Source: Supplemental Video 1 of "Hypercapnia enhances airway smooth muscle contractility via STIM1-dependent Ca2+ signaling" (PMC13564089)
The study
The authors expose cultured airway smooth muscle cells to high carbon dioxide (hypercapnia) and study calcium handling inside the cells, the signalling involved, and airway contraction.

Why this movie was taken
It belongs to the first experiments, live single-cell calcium imaging in primary mouse tracheal airway smooth muscle cells carrying the genetically encoded sensor GCaMP6 (brighter when calcium rises). Cells are switched from control medium (30-40 mmHg CO2) to buffered high-CO2 medium (60-120 mmHg, outside pH 7.4). The exact CO2 level, whether calcium was in the medium, and when the switch falls in the movie are not stated. Two panels show the same field: left, the green signal (labelled "Raw eGFP signal", most likely GCaMP6 in the green channel); right, the same signal in "Fire" pseudocolour, dark blue low to yellow-white high. Wide-field microscope; methods give one image every 15 s; printed clock runs from 0 to about 59 min. Scale bar 50 µm.

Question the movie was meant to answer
Does the calcium signal in the cell change during exposure to high CO2, and if so when and where in the cell?

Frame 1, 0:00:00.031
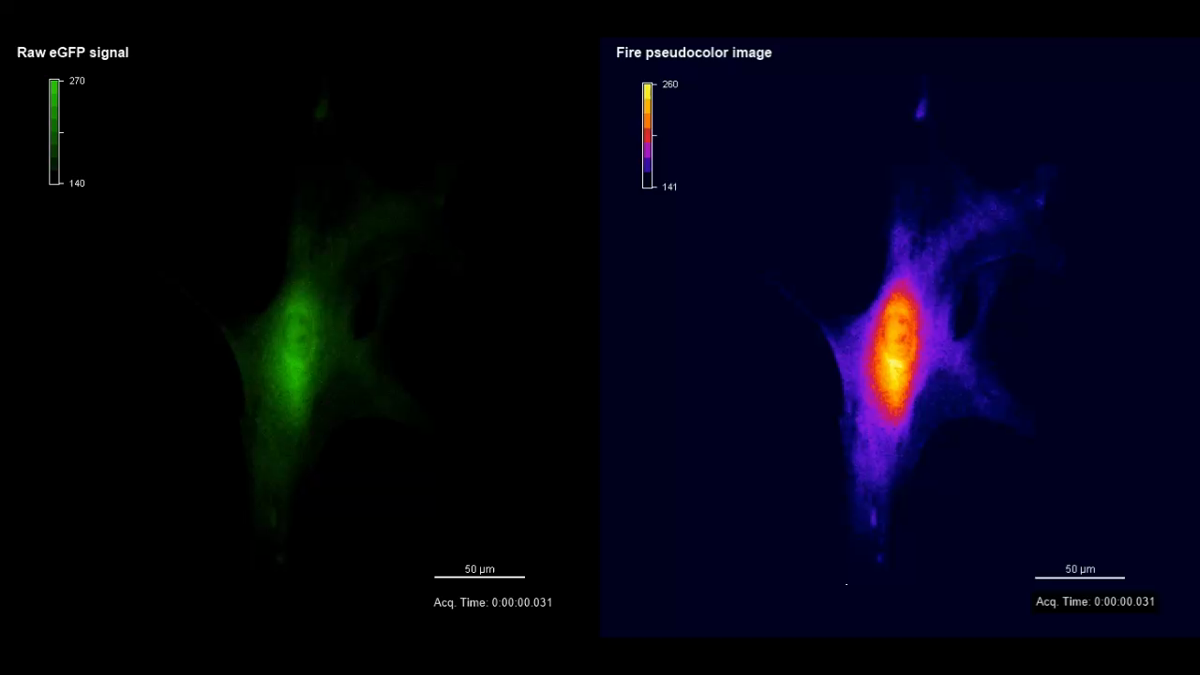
This is a mouse tracheal airway smooth muscle cell, the contractile cell that sets airway calibre, spread in culture with long tapering processes. At rest, such cells keep cytosolic calcium near 100 nM by pumping it into the sarcoplasmic reticulum (SERCA) and out across the plasma membrane. Release through IP3 or ryanodine receptors, or entry through membrane channels, raises it; calcium-calmodulin then activates myosin light chain kinase, and actomyosin contracts.

The experiment asks whether high CO2 disturbs this balance. CO2 crosses membranes and can acidify the cytosol even when outside pH is held at 7.4, and because acid dims GCaMP, a brightness change need not be purely calcium.

The cell starts with its strongest GCaMP6 signal in and around the nucleus, and weak signal in the processes. Two darker spots within the bright oval are probably nucleoli, placing the nucleus in its upper half; the peak lies just beyond, perhaps over perinuclear reticulum. This gradient does not prove higher central calcium, since a wide-field image of a single-wavelength sensor also brightens where the cell is thicker or holds more sensor. No calcium wave or contraction can be judged from one frame, and whether CO2 is already raised is unknown, so this is only the reference for later change.

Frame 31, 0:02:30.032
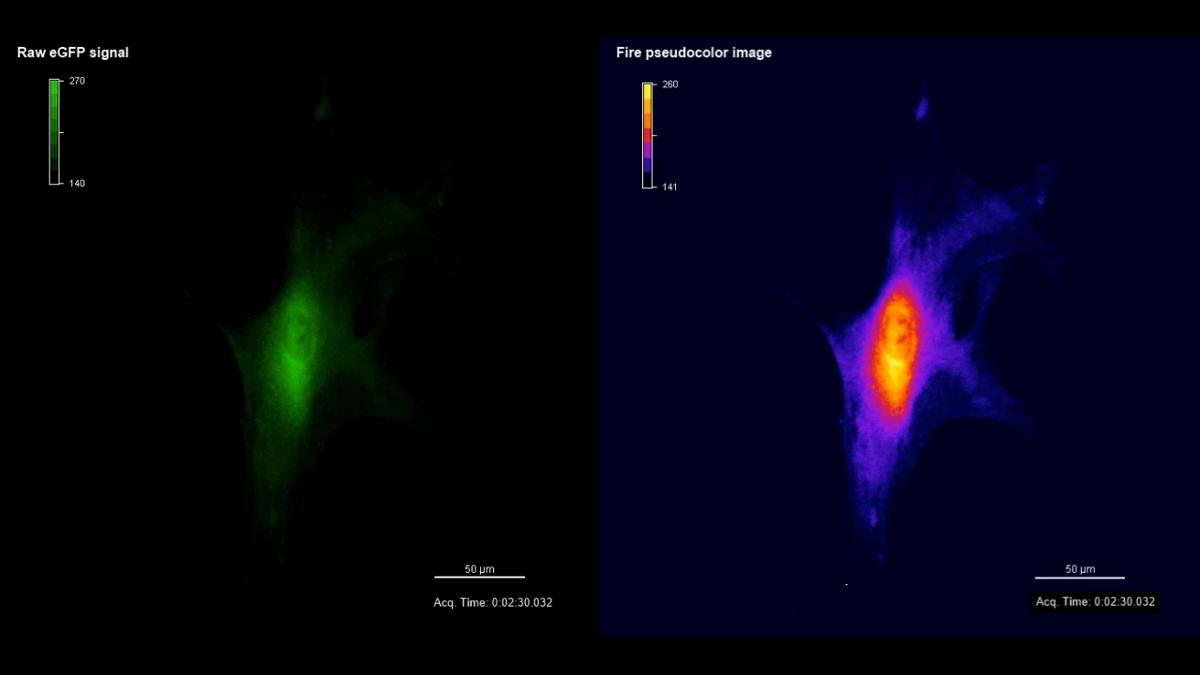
The cell holds its calcium balance steady for just over two minutes, then begins to lose GCaMP6 signal. The first nine or so images vary by well under 1% in the nucleus, with no wave from the centre or from any process, so leak and entry are probably matched by SERCA uptake and extrusion across the plasma membrane. Brief events could still be missed: in airway smooth muscle, agonist-driven calcium oscillations often last only seconds, shorter than the 15 s between images.

The last image, at 2:30, is about 4% dimmer in nucleus, perinuclear peak and cell body. That is a small step but far outside the earlier scatter, and its abruptness against so flat a baseline hints at an outside change, perhaps the arrival of high-CO2 medium. One image cannot yet separate acid dimming of the sensor, a fall in calcium, or a disturbance of the optics.

The processes keep their positions, so the cell does not visibly shorten, although firm attachment to the dish could hide a change in tension.

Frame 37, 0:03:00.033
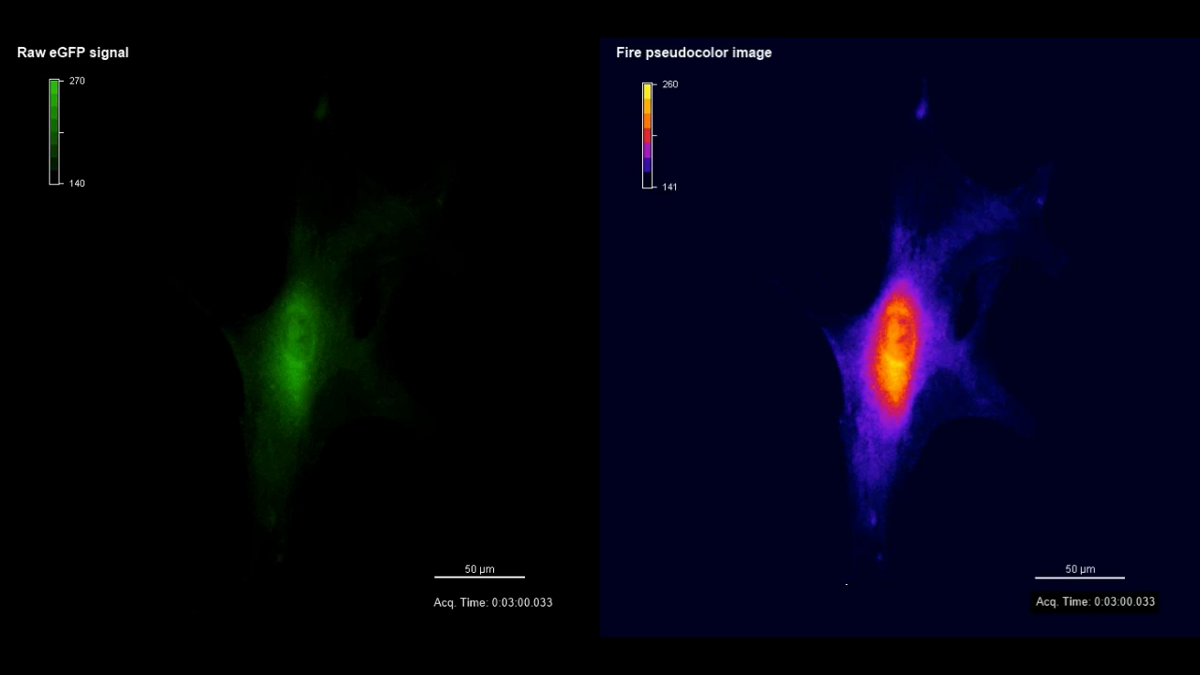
The cell's GCaMP6 signal is now falling fast everywhere at once. Over two more images the nucleus and the peak beside it drop to about 14% below their starting level, and the faint processes lose more in proportion, partly because the display hides everything below a fixed floor. The nucleoli stay as sharp as before, so lost focus is unlikely, and the processes do not retract, so there is no sign of contraction.

A loss shared by nucleus, cell body and processes, with the same timing in each and no front travelling between them, does not look like local release or local pumping. Two cell-wide causes fit. CO2 may be entering and acidifying the cytosol, which dims GCaMP6 without any calcium change because such sensors lose brightness in acid (PMC8660884). Or cytosolic calcium may be falling as SERCA and plasma membrane pumps outpace leak and entry. A drop in illumination or background during a medium exchange would look similar.

The fall is many times larger than the earlier fluctuations, so it is a real step in the recording and a plausible time for the switch, although nothing in the frames marks one.

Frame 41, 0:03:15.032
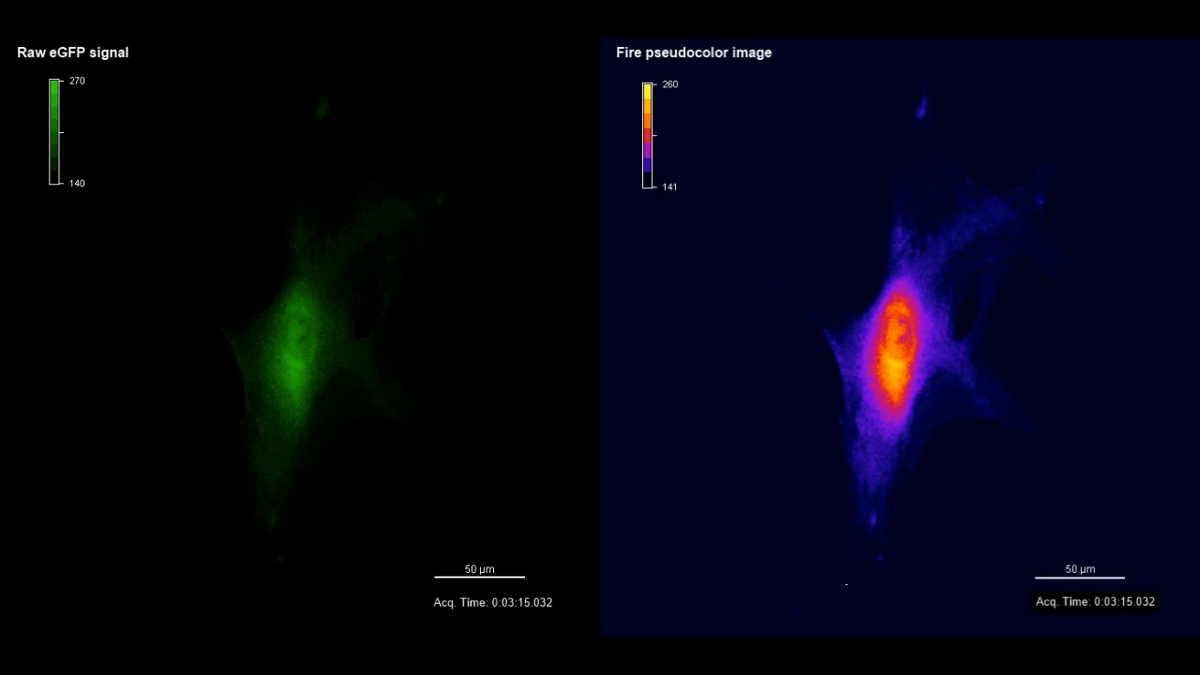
The cell keeps losing GCaMP6 signal, by about another 5% in the nucleus in a single image, which puts the nucleus nearly a fifth below its starting level. The side and broad upper processes sink close to background. No region brightens and no front crosses the cell, so there is still no sign of calcium release or local entry.

A fall now spread over four images cannot be a one-image fluctuation. Dimming over tens of seconds fits CO2 diffusing in and forming carbonic acid, which would quench the sensor throughout the cell. A real fall in calcium would fit too, and the two may be linked: in airway smooth muscle, intracellular acid has been reported to lower calcium by acting on voltage-dependent calcium channels (PMC7898145). If acid is responsible, proton export and bicarbonate uptake might restore the signal over minutes. Nuclear detail is as crisp as before the fall, so defocus is a poor explanation, while a change in lamp output or medium background is not excluded.

The processes keep their reach, giving no evidence of contraction, as expected if calcium is not rising.

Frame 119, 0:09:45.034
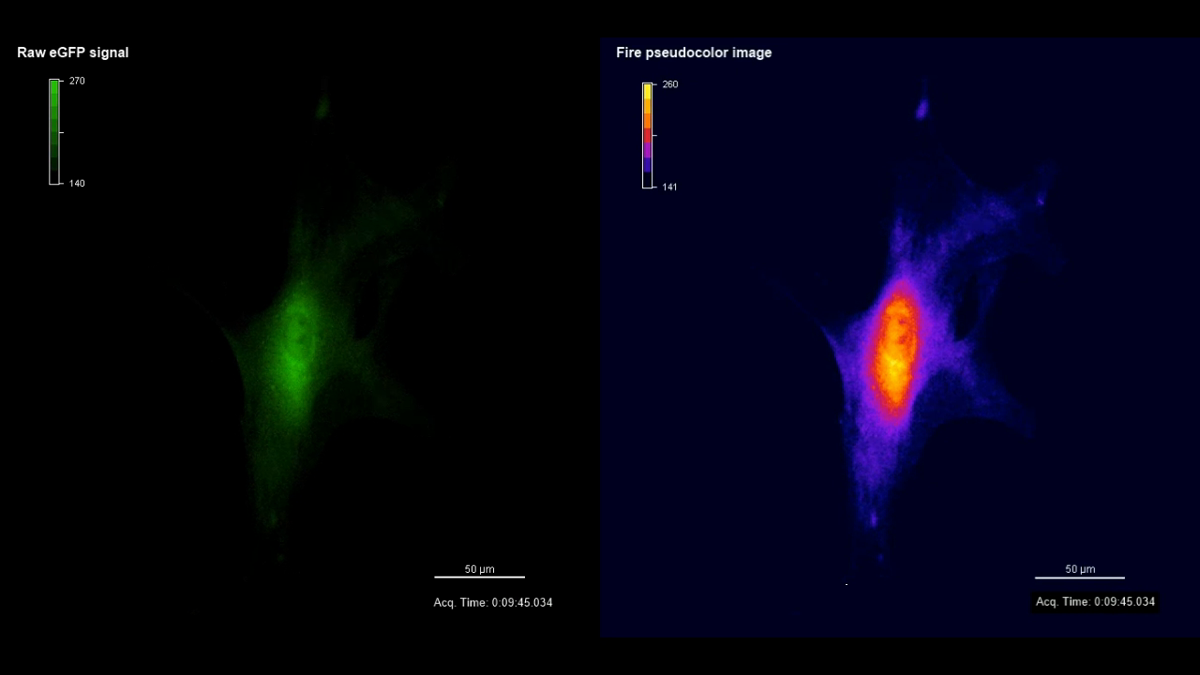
The cell reaches its lowest GCaMP6 signal and then starts to recover. The fall slows and bottoms out at about 4:15 to 4:30, with the nucleus about a quarter below its starting level. From about 5 minutes the signal climbs steadily, and by 9:45 about two-thirds of the loss has been regained. Nucleus, perinuclear peak and processes turn together, with no front or repeated pulses in the sampled images, and the nucleus is still about 9% below where it began.

A sharp cell-wide drop followed by a slow return is the shape expected of a CO2 acid load: CO2 enters within a minute or so, then sodium-proton exchange and bicarbonate uptake restore pH and un-quench the sensor at constant calcium. A transient fall in calcium that is slowly refilled by entry or store leak would look the same, as would a disturbance of the medium that settles. Such a slow rise looks unlike a release wave, which usually crosses such a cell in seconds. Bleaching would dim the sensor instead.

The recovery has much the same proportion in centre and processes, so it gives no reason to place a calcium source beside the nucleus. The processes keep their reach, so the cell shows neither spreading nor contraction.

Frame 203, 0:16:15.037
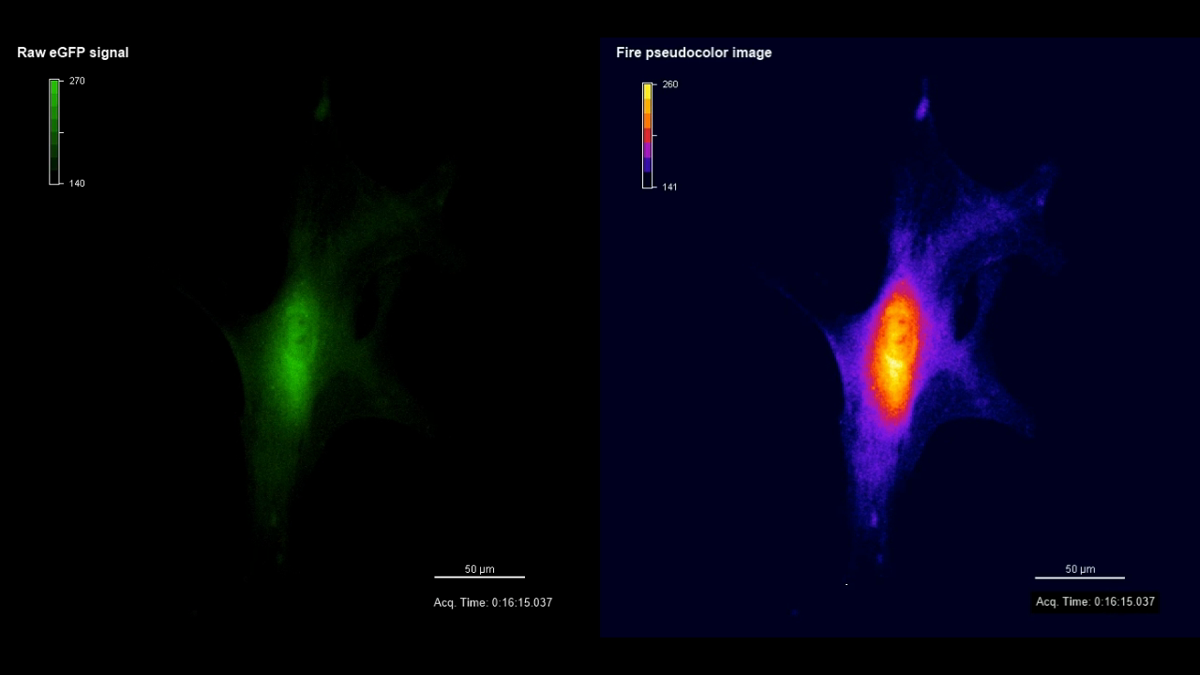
The cell completes its recovery and carries on past it. GCaMP6 in the nucleus regains its starting level at about 14 to 15 minutes, the whole cell does so at about the same time, and the climb does not stop there. It has slowed since the first minutes of recovery but shows no plateau at the old baseline. Nucleus, perinuclear peak and processes gain together, and the faint processes gain at least as much in proportion as the centre. The nucleus probably follows the cytosol because calcium passes through nuclear pores.

Restoring pH explains a return to baseline better than a steady passage through it, although bicarbonate uptake could overshoot. A climb this long, with no front or pulses in the sampled images, fits a drifting calcium set-point better than a single store release, which pumps would normally clear within a minute or so. Entry, perhaps store-operated, may slightly exceed extrusion, or SERCA may be retaining less. Slow illumination or focus drift is not excluded, and by 16:15 the signal is only a few per cent above its start, so further brightening is needed to tell these apart.

The processes keep their reach, so any calcium gain produces no visible shortening; it may be too small to activate much myosin, or adhesion may resist it.

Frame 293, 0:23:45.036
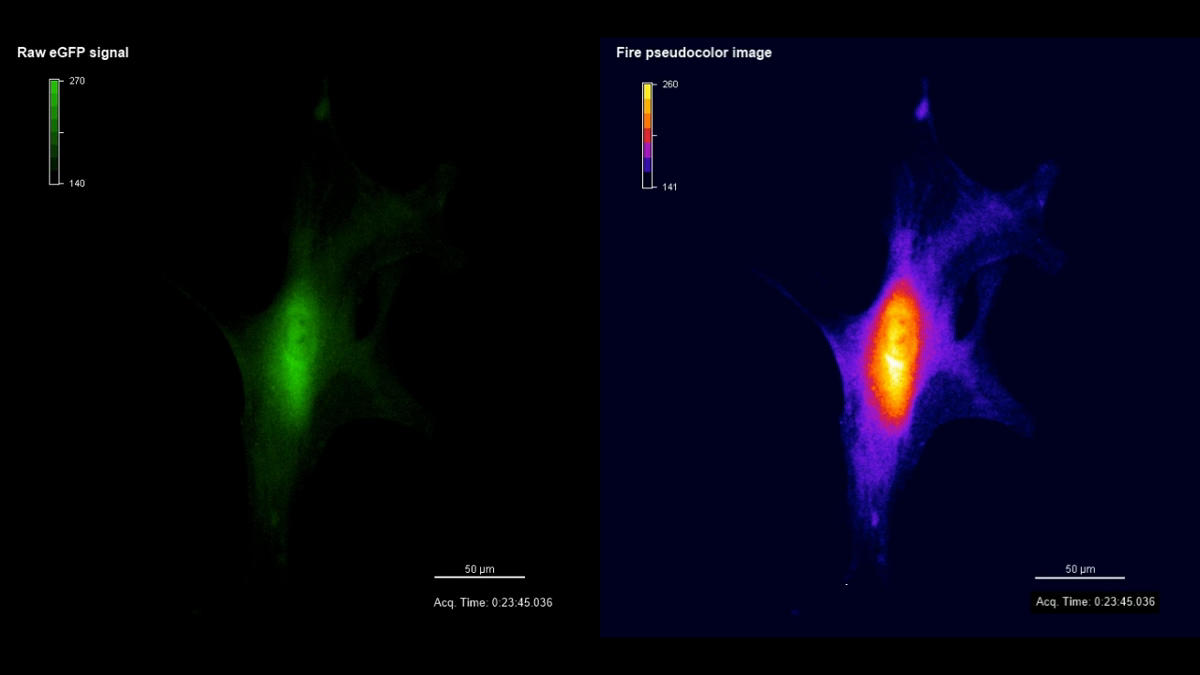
The cell keeps gaining GCaMP6 signal and is now clearly above where it started, by about 15% over the whole cell. The rise is slow for the first minute or so, then steady until about 21 to 22 minutes, when it stalls for one to two minutes before edging up again. The processes gain at least as much in proportion as the nucleus and the peak beside it; they look less changed only because they are faint. No front or pulse appears in the sampled images.

A gain in about the same proportion throughout the cell is what a shared calcium rise would give, since free calcium evens out through the cytosol and nuclear pores within seconds. Entry or store leak would then be running slightly ahead of SERCA and the plasma membrane pumps, and a stall this short is not yet a new balance. The same pattern would come from slowly brightening illumination, or from the sensor becoming less acid than at the start. It argues against a source confined to the perinuclear reticulum and against cytoplasm merely being drawn to the centre.

The processes keep their reach, so shortening is still not evident.

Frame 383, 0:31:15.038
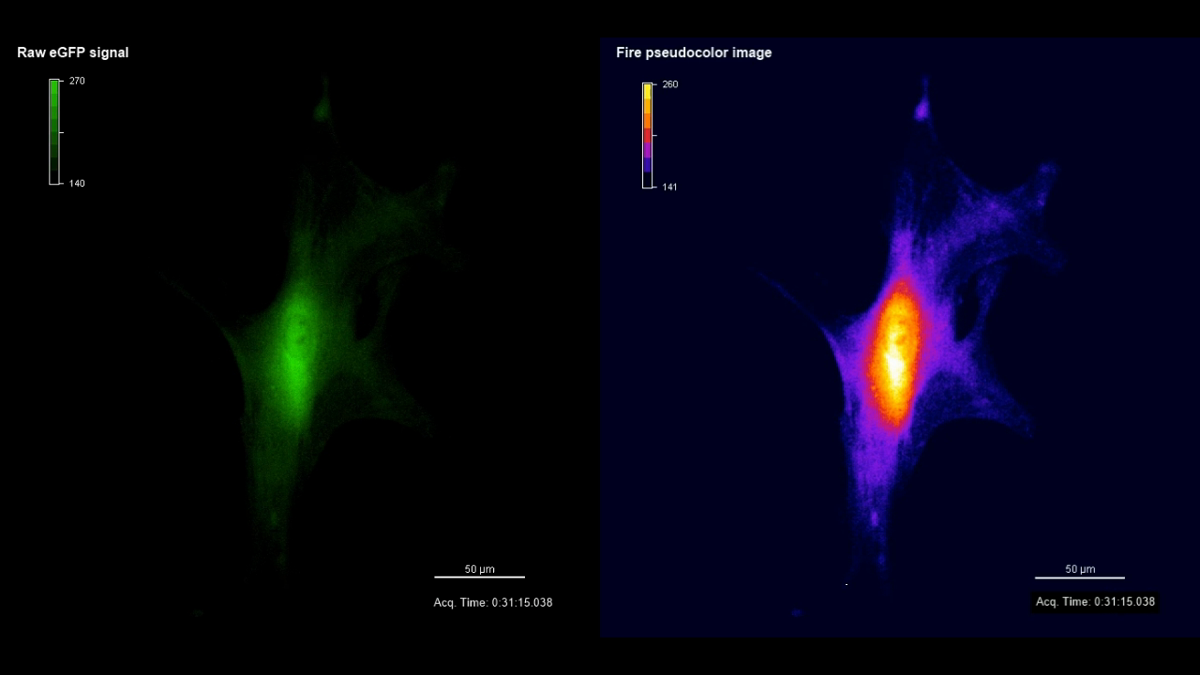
The cell resumes its rise almost at once, then levels off. GCaMP6 climbs until about 28 to 29 minutes, when the whole cell is about a quarter above its start, and it holds there to 31:15. The processes gain with the centre and in similar proportion. The perinuclear peak approaches the top of the display scale, so part of its slower gain may be hidden. No front or pulse appears in the sampled images.

So late a climb, beyond the starting level, makes pH recovery from the early dip an unlikely sole cause. If calcium is rising, entry or reticulum leak has exceeded pumping for some 20 minutes, and the levelling would mark pumps catching up, because SERCA and the plasma membrane pumps work faster as calcium rises. The shared proportion still fits free calcium spreading through the cytosol within seconds and does not single out the perinuclear reticulum. A calcium-independent change in brightness that affects the whole cell remains possible.

The nucleoli can still be made out and the processes keep their reach, giving no evidence of defocus or shortening.

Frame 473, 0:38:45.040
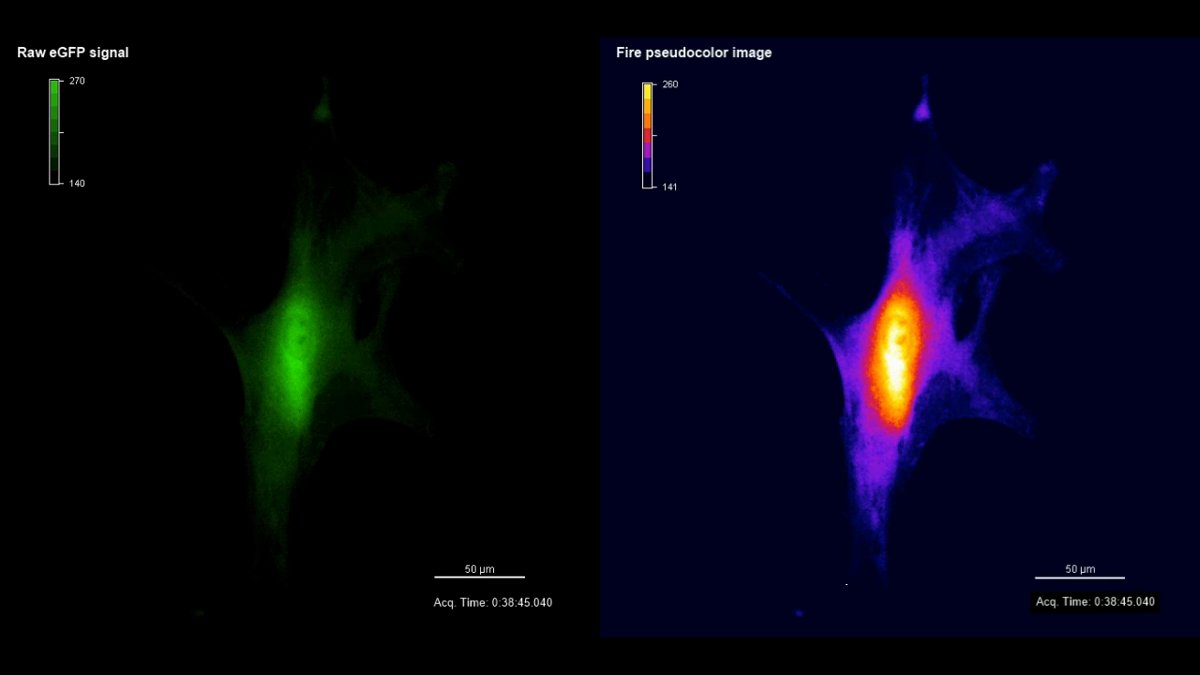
The cell's centre and periphery part company for a few minutes, then rise together again. After a pause that lasts until about 34 minutes, GCaMP6 climbs in and below the nucleus and, most strongly, at the base of the thin upper process, which gains about a fifth over the interval. Meanwhile the side and broad upper processes and the narrow end of the lower process fade slightly until about 35 to 37 minutes. By 38:45 the fading has been largely made up. All changes are gradual, with no front or pulse in the sampled images.

The divergence is small, but one shared calcium rise would not produce it, because free calcium evens out within seconds. Some of the pattern is therefore probably geometry: the cell may be shifting cytoplasm, and the sensor in it, from flat margins toward the body and the roots of its processes, or those roots may be thickening. Weak actomyosin tension could do that without moving the attached tips, which keep their reach. The return of the outer signal then fits a shared rise added on top. Without a calcium-independent reference, gain at any one place cannot be equated with calcium gain.

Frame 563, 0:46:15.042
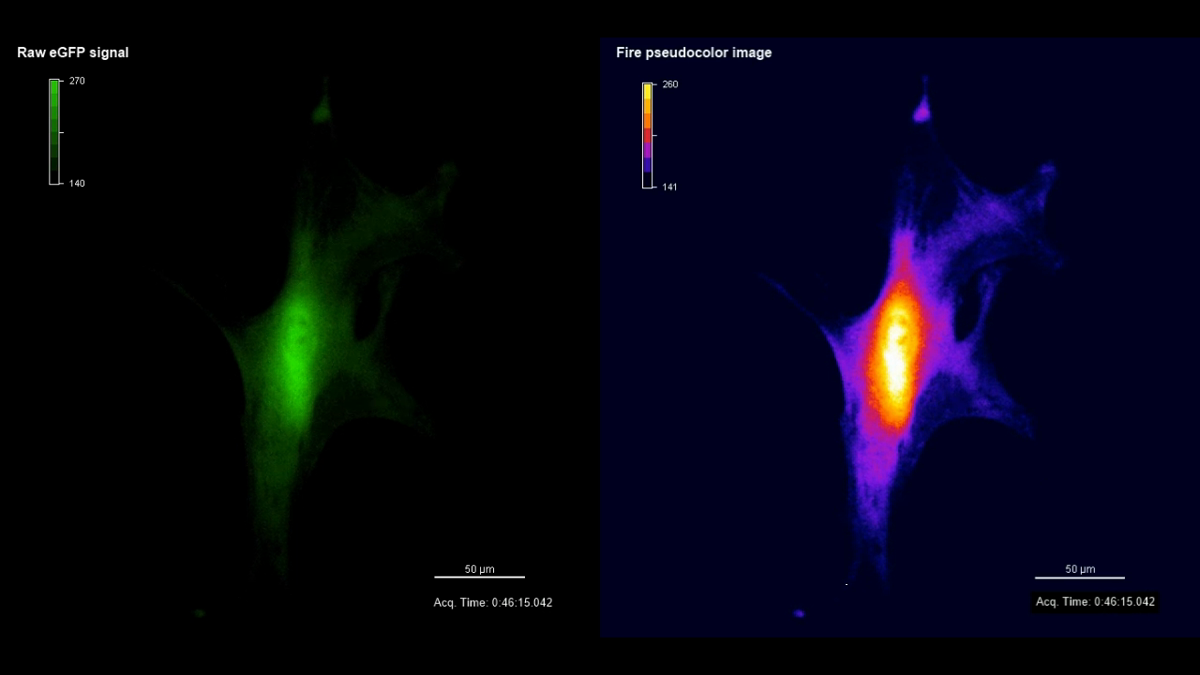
The cell gains GCaMP6 signal throughout, now most of all at the roots of its processes and down the lower process. Little changes until about 41 minutes; after that the rise quickens. The bases of the thin upper process and of the lower process gain about a fifth over the interval, and the tapering end of the lower process fills, so that its brightest band becomes wider. The side and broad upper processes also brighten, by roughly a tenth, and the nucleus by less. No front or pulse appears in the sampled images.

A renewed gain in every part fits a shared calcium rise, with entry or store leak again ahead of pumping. It cannot be the whole story, because calcium that evens out within seconds would not favour one end of the cell. The lower process is probably also thickening, or receiving cytoplasm and sensor. The total signal of the cell rises by about a tenth, so moving existing sensor from centre to processes is not enough by itself, and the idea that cytoplasm is being drawn inward loses support.

The process tips keep their reach, so the cell shows no shortening. Because the centre is near the top of the display scale, its gain may be understated.

